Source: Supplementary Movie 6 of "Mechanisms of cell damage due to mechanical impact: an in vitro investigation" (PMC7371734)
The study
The authors grow human Hs27 fibroblasts in 35 mm petri dishes, expose dishes to controlled mechanical impact in a drop tower, and follow the cell populations before and after by live imaging inside the incubator.

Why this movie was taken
It accompanies the methods, to illustrate how confluency (the fraction of the area covered by cells) is measured. It is a single panel: one region of interest filmed in phase contrast with a 10× objective on an Incucyte system. No fluorescent marker is mentioned for it. The red lines appear to be the contours drawn by the automated segmentation software, which was trained on Hs27 cells. The printed field is 1.70 × 1.27 mm (2.16 mm²); scale bar 300 µm. The methods give one image every 30 min, but the interval between movie frames is not stated and no clock is printed. The passage, the position in the dish and whether this dish was exposed to an impact are not stated.

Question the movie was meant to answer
How are the cells outlined by the software over time, and how much of the field do they cover?

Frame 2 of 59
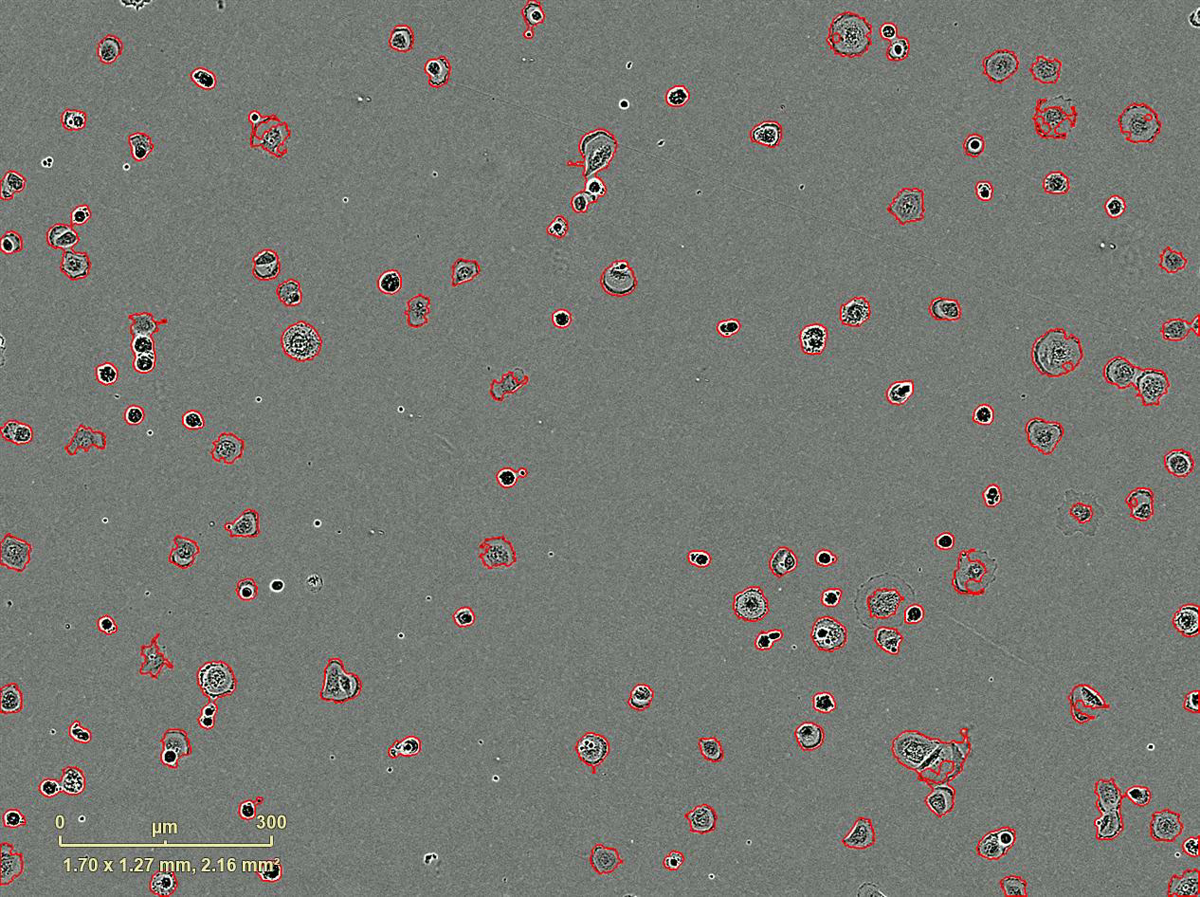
These Hs27 fibroblasts look freshly seeded and are part-way through attaching to the dish, though the frame alone cannot exclude cells rounded up by stress or death. Fibroblasts need anchorage: in other work, integrins bind proteins adsorbed to the plastic, adhesions form, and Arp2/3-driven actin polymerisation pushes out a flat lamella until actomyosin tension and microtubules pull the cell into a spindle. Spread cells then migrate and divide, so the fraction of dish they cover combines cell number with area per cell. The movie tests how well automated outlines capture that quantity.

Most of these cells already sat at the same places one image earlier, so they had settled rather than drifted in. They were then faint, probably out-of-focus dots without outlines, so the software scored an occupied field as empty.

The population now spans the early stages of spreading. Many cells are still compact spheres, thick enough to give a dark centre and bright phase halo; others have flattened into discs around a granular centre, consistent with isotropic spreading, and a few have ragged or pointed margins that suggest protrusions. Almost none is an elongated spindle yet. Most sit alone, and the outlines enclose about 6–8% of the field. On several flat cells the contour hugs the thick body and misses a thin, low-contrast lamella, so it underestimates their area.

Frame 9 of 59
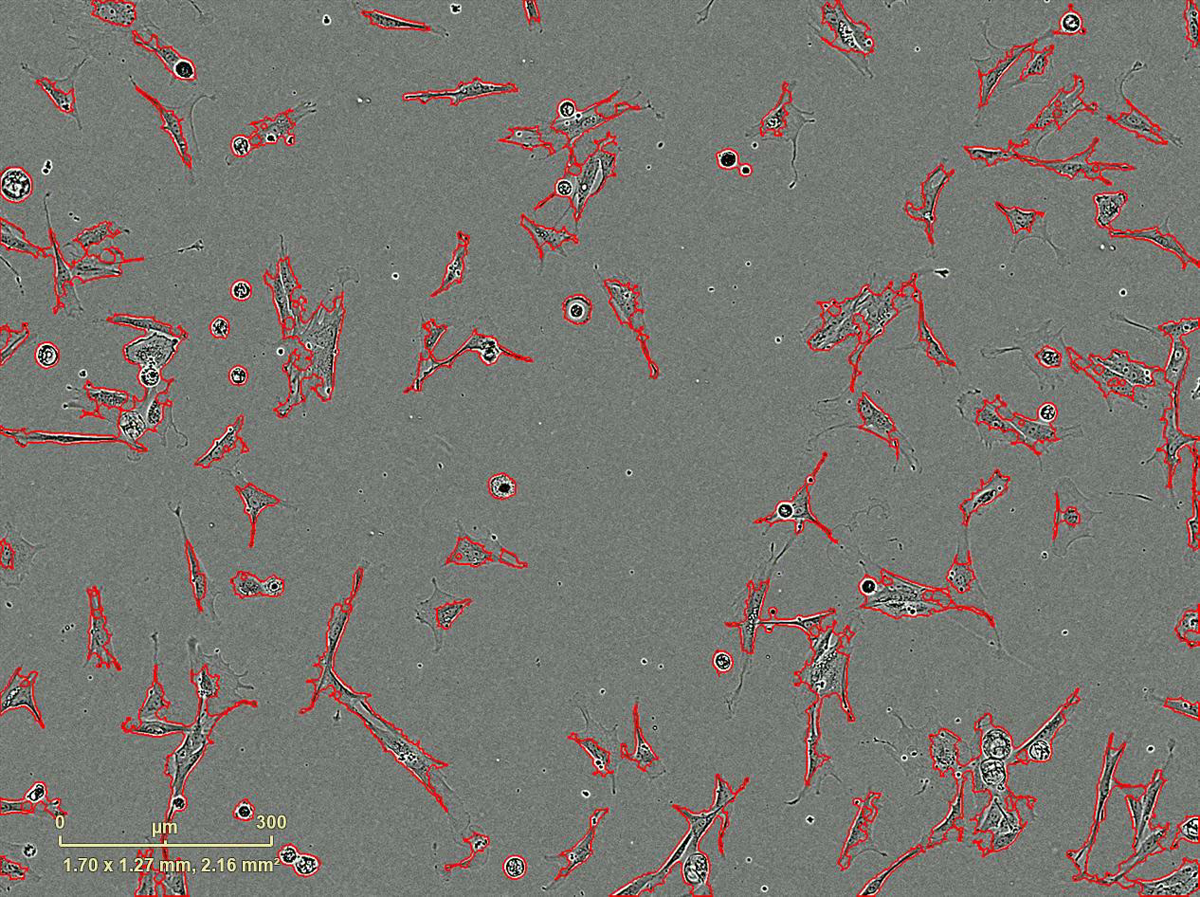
The fibroblasts have broken their radial symmetry and polarised, which supports the freshly seeded reading over widespread death. Discs first became ragged or angular, then drew out into spindles and branched shapes with long, thin processes. Cells did this asynchronously: compact spheres dwindle throughout, yet a minority remains round, probably slow to attach or non-viable.

Underneath, protrusion has probably become restricted to a few sites, where adhesions mature and hold, while actomyosin contraction, known to be RhoA-driven in other fibroblasts, pulls in the sides between them and microtubules support the extended arms. Longer reach also brings neighbours into contact, forming small groups and chains.

Outlined coverage rises by more than half, from about 6% to 10% of the field, mainly through spreading; I cannot identify a clear division. Some large, bright spheres appear on or beside spread cells, and these could be mitotic, detaching or loosely settled cells. The contours still miss thin lamellae and tails, so polarisation adds a new source of underestimated area.

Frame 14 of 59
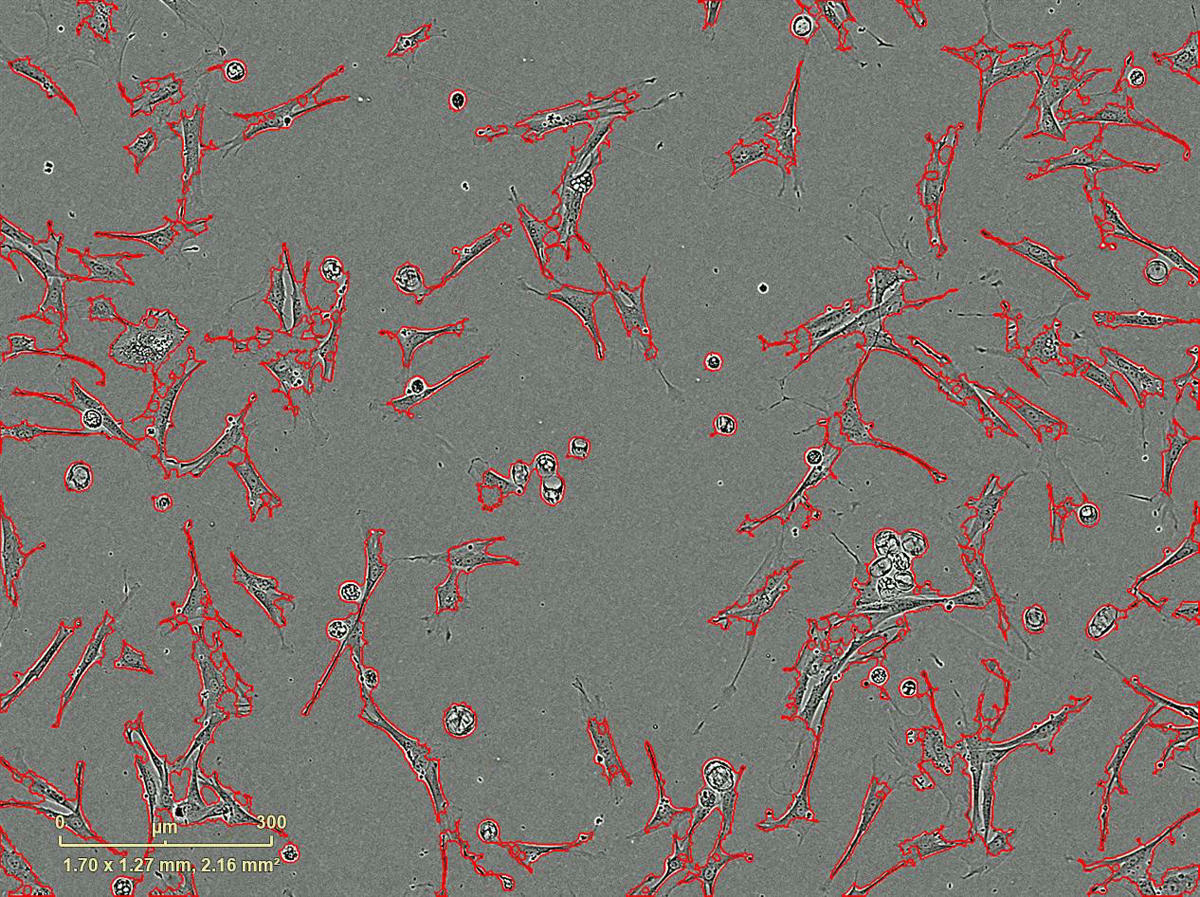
The polarised fibroblasts are now pulling out longer arms, shifting position and linking with neighbours, while a second population of spheres comes and goes above them. On the right, one spindle lengthens into a curved body with a long process, and a star-shaped cell narrows into a spindle while still carrying a dark sphere. This fits cycles of leading-edge protrusion and rear retraction, with actomyosin working against adhesions that hold some ends longer than others.

Many large, granular spheres appear singly or in clusters and are gone an image later; the latest cluster sits on a spread pair that barely changed beneath it. That favours loosely settled, drifting cells over mitotic rounding, which should involve a spread cell rounding up in place and leaving two daughters. They may be non-viable, but no marker tests this. A few smaller spheres do ride on the same cell over several images.

Outlined coverage keeps climbing, from about 10% to 14% of the field, mostly because cells spread and lengthen. The software also counts drifting spheres, adding temporary area while still missing thin lamellae.

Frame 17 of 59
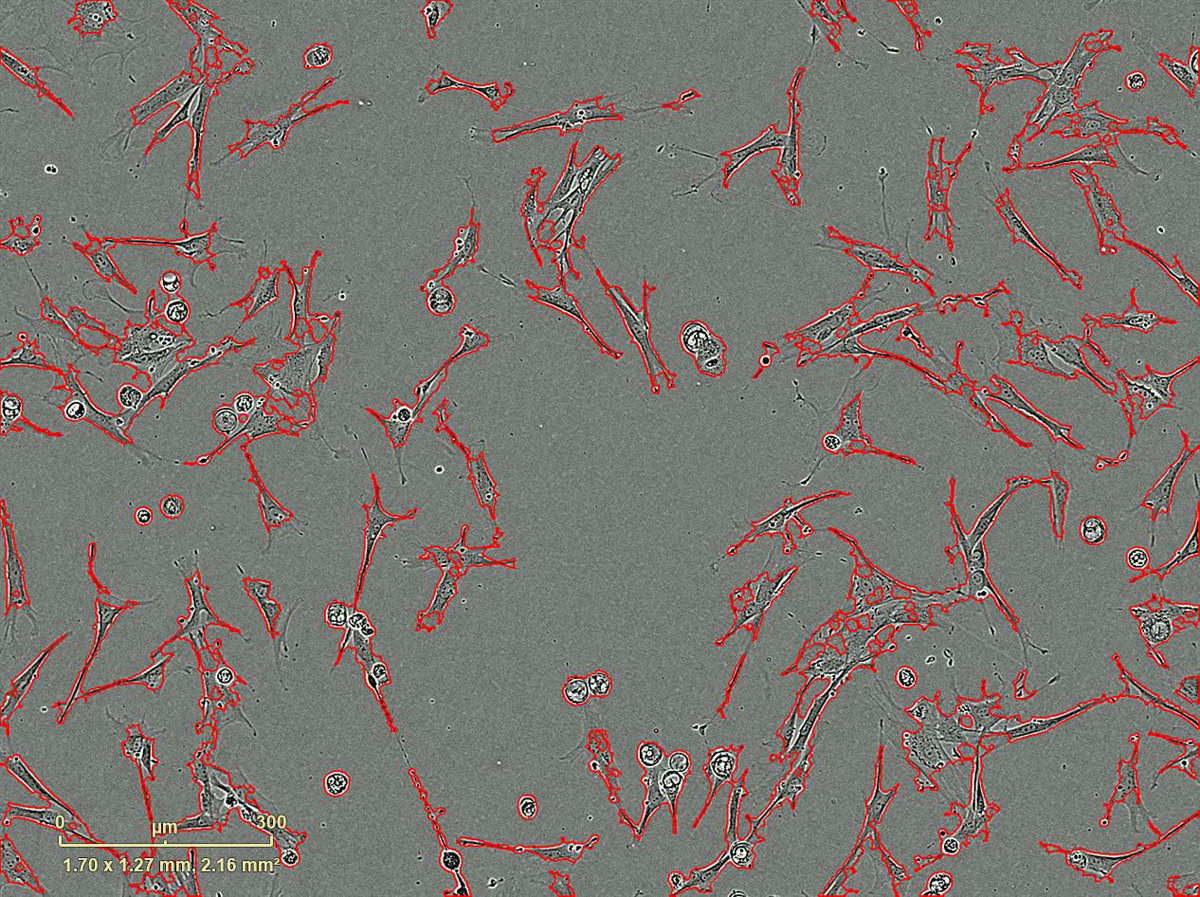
The fibroblasts are now crawling and repolarising rather than simply spreading, and contacts are exchanged rather than steadily gained. At left, two spindles joined at their bases separate; one swings round to touch the granular flat cell. Nearby, a small triangular cell contracts, then draws out into a spindle with a long tail. This fits new adhesions holding the front while older ones release at the rear.

The most striking change is in the long cell at lower left-centre. It thins into a taut spindle, and between the last two images its body shifts about 110 µm to its far end and becomes a smooth, dark sphere strung on a beaded thread. Rear adhesions may have yielded while the body recoiled, but the rounded body held by fibres is also how a fibroblast looks at mitotic entry, when cells elsewhere dismantle focal adhesions and keep retraction fibres (PMC9106588). Detachment is a third possibility; what the cell does next should separate them.

Most free spheres disperse between images, although a few stay on spread cells throughout, so some probably adhere. Coverage barely rises, to about 15%, and the contours break along the thread and miss pale lamellae.

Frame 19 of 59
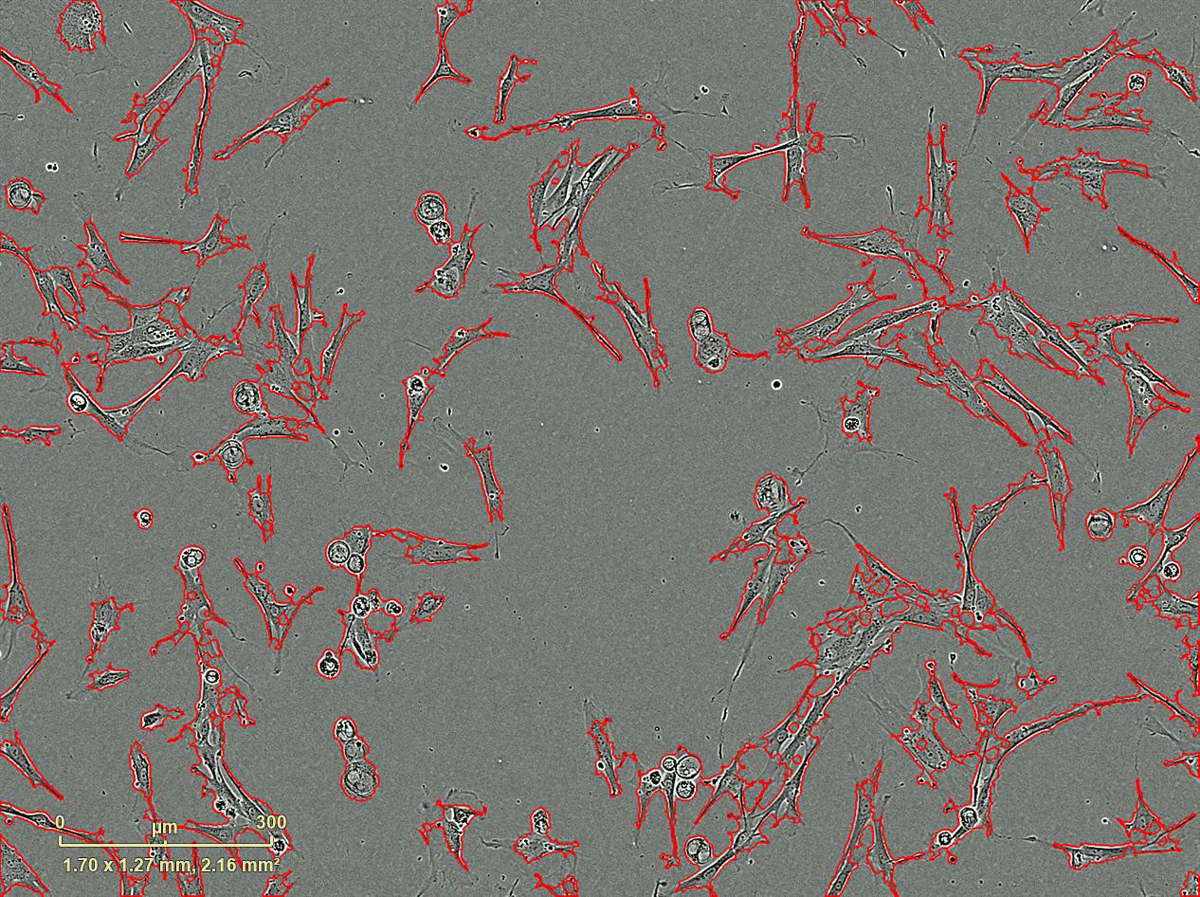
The fibroblasts are now in a strongly retractile phase of their motility cycle: several drop long tails and shorten instead of gaining area. At lower left, a spindle and its tailed neighbour contract almost in place into small ovals over two images, while the forked cell shortens and ends up beside the spheres it had reached toward, where an elongated neighbour now makes contact. Rear adhesions have probably released, letting actomyosin pull the tails in faster than the front extends; partial detachment could look similar.

The dark sphere on the beaded thread flattens within one image: a broad, ragged-edged cell lies where it sat, with only scattered beads of the thread left. It therefore kept or quickly rebuilt its adhesions, which argues against detachment or death. Mitotic rounding followed by re-spreading fits well, and so does recoil followed by re-spreading, because I cannot resolve two daughters.

Many free spheres still scatter between images, yet the cluster on the pair at bottom centre persists, so some do stick. One small sphere gives way to a flat oval cell nearby, possibly late attachment, though identity is uncertain. Outlined coverage stays roughly level as retraction offsets extension.

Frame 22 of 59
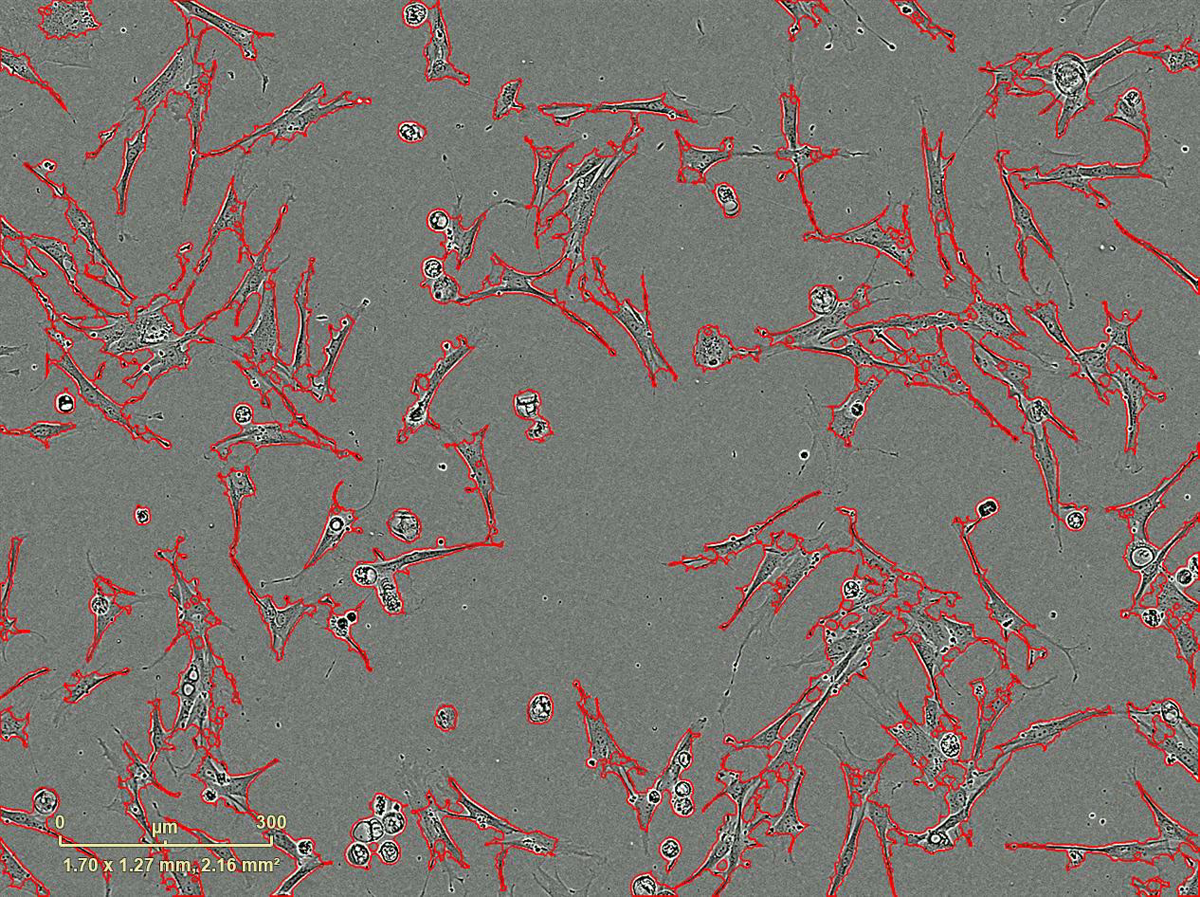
The fibroblasts swing from retraction back into extension, which suggests that shortening is a reversible part of their motility cycle. One lower-left oval puts out pointed arms again by the next image, arguing against detachment there. At upper right, a compact angular cell becomes a long-tailed spindle and the upright spindle beside it lengthens, probably as new adhesions hold protruding ends.

The cell that rounded on the beaded thread and re-spread now gives way to two linked bodies, which then draw out side by side. This makes it the first reasonable division candidate, although a neighbour crawling in beside it would look the same and there is no nuclear marker.

Contacts keep turning over. The arm joining the forked pair at left thins over two images and is then lost: one cell draws back toward the granular cell while the other straightens into a spindle, as expected if tension outlasts a weak junction. A small cell just below briefly meets the neighbour above, then stretches downward to touch a process from the triangular cell.

Some spheres do adhere: one stays on the forked cell until the last image, when it lies beside it; others regroup freely. The large ring over a spread cell at upper right is new, so landing or rounding remain possible. Coverage rises slightly, mostly through re-extension.

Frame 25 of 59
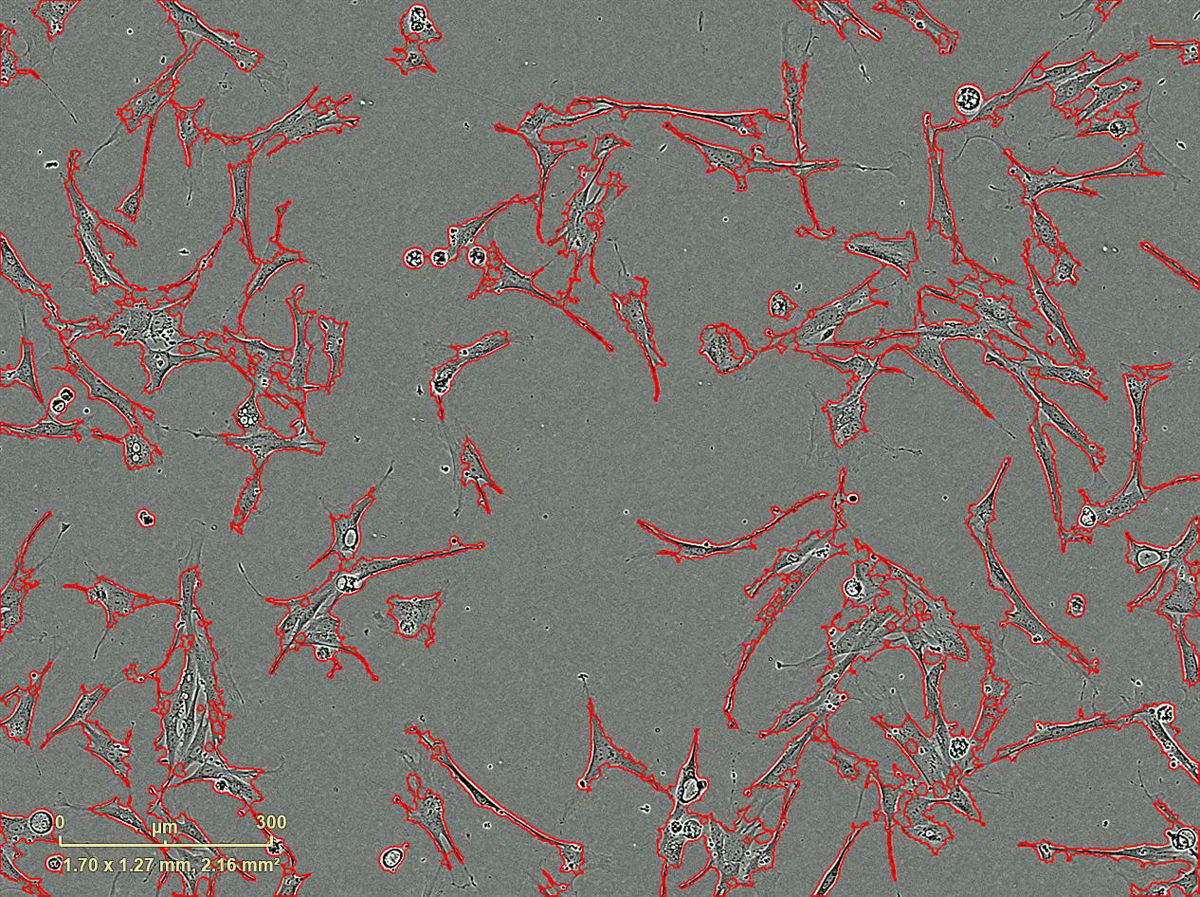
Contact is now organising the fibroblasts into parallel groups, while some latecomers appear to spread. At lower left, a loose column packs into a bundle of aligned spindles, and a neighbour's arm reaches its side. Nearby, the process of the triangular cell loses its partner above by the next image and shortens, while its body joins two cells on the right, including the long-armed spindle. Contact guidance and shared tension probably align the groups, as in other fibroblast cultures.

A flat, granular cell appears beside that trio after one image and stays, close to where granular round cells lay; delayed adhesion is likely, though identity cannot be traced. This tempers the earlier suggestion that spheres are non-viable: some probably attach late. The large ring at upper right vanishes without a clear daughter pair, which favours a visitor but does not exclude division.

Free spheres become fewer, so the roughly steady or slightly higher coverage increasingly reflects spread cells. Contours merge touching neighbours, measuring area rather than cell number.

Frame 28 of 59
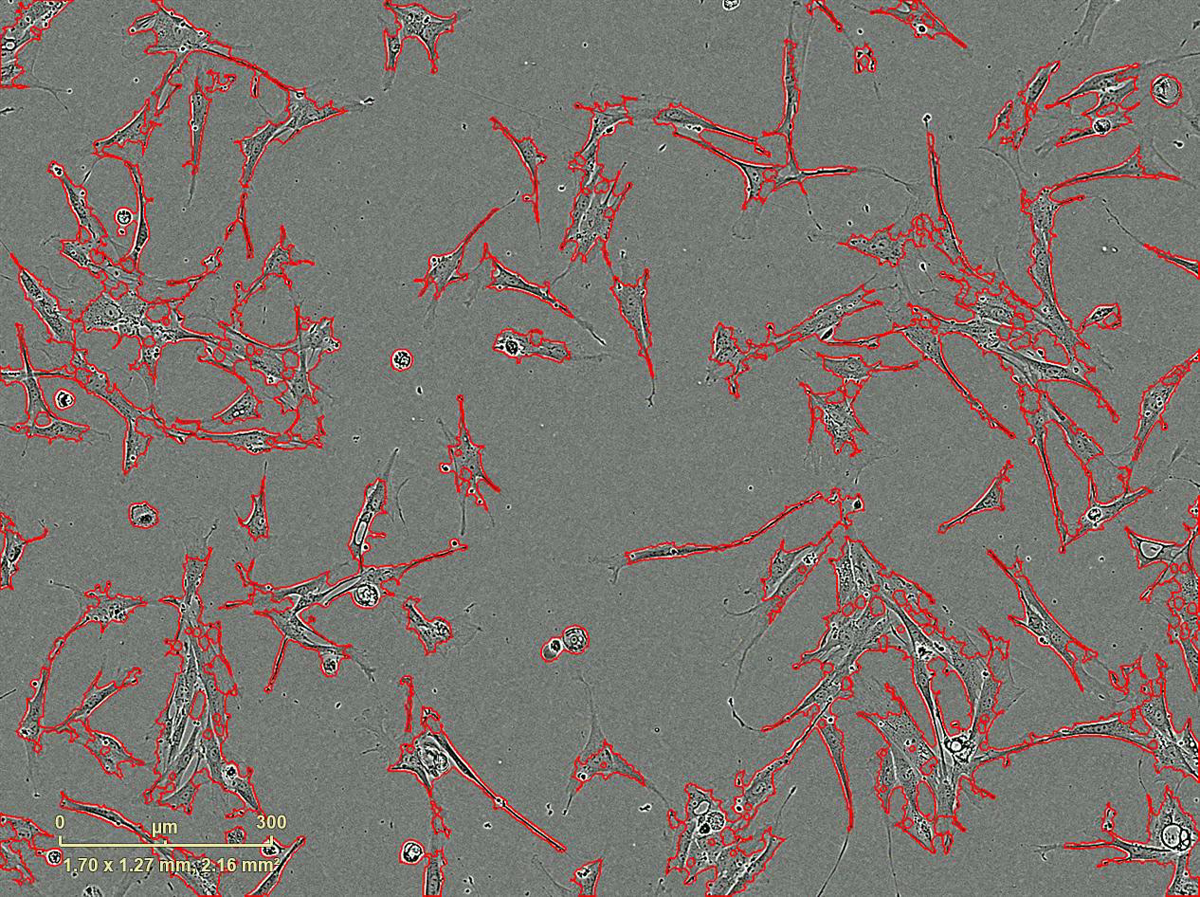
The fibroblasts are building a connected network around open gaps, and one cell shows what is probably cytokinesis. Beside the granular cell at left, a flat angular cell is replaced after one image by two equal dark spheres touching each other, and an image later by flat tissue. A spread cell that rounds into a matched pair and flattens at once fits division; two settled visitors landing together are less likely, because the flat cell itself is gone while they are there.

Contacts are made and lost meanwhile. At left, a spindle and a cross-shaped neighbour send lamellae toward each other, meet two images later and stay joined, closing a ring of cells. The small cell hanging below is then left on a thinning arm and separates. The lower trio opens from a compact bundle into a V. On the right, what looked like one long spindle parts into two cells, probably end-to-end neighbours, since neither rounded up first. Traction probably holds only where junctions and adhesions can bear it.

Late attachment gains support: a small dark sphere between the left groups stays in place, then becomes broader, granular and ragged-edged in the last image, as in early spreading, though swelling of a dying cell remains possible.

Coverage stays roughly level, and the contours still miss fine processes.

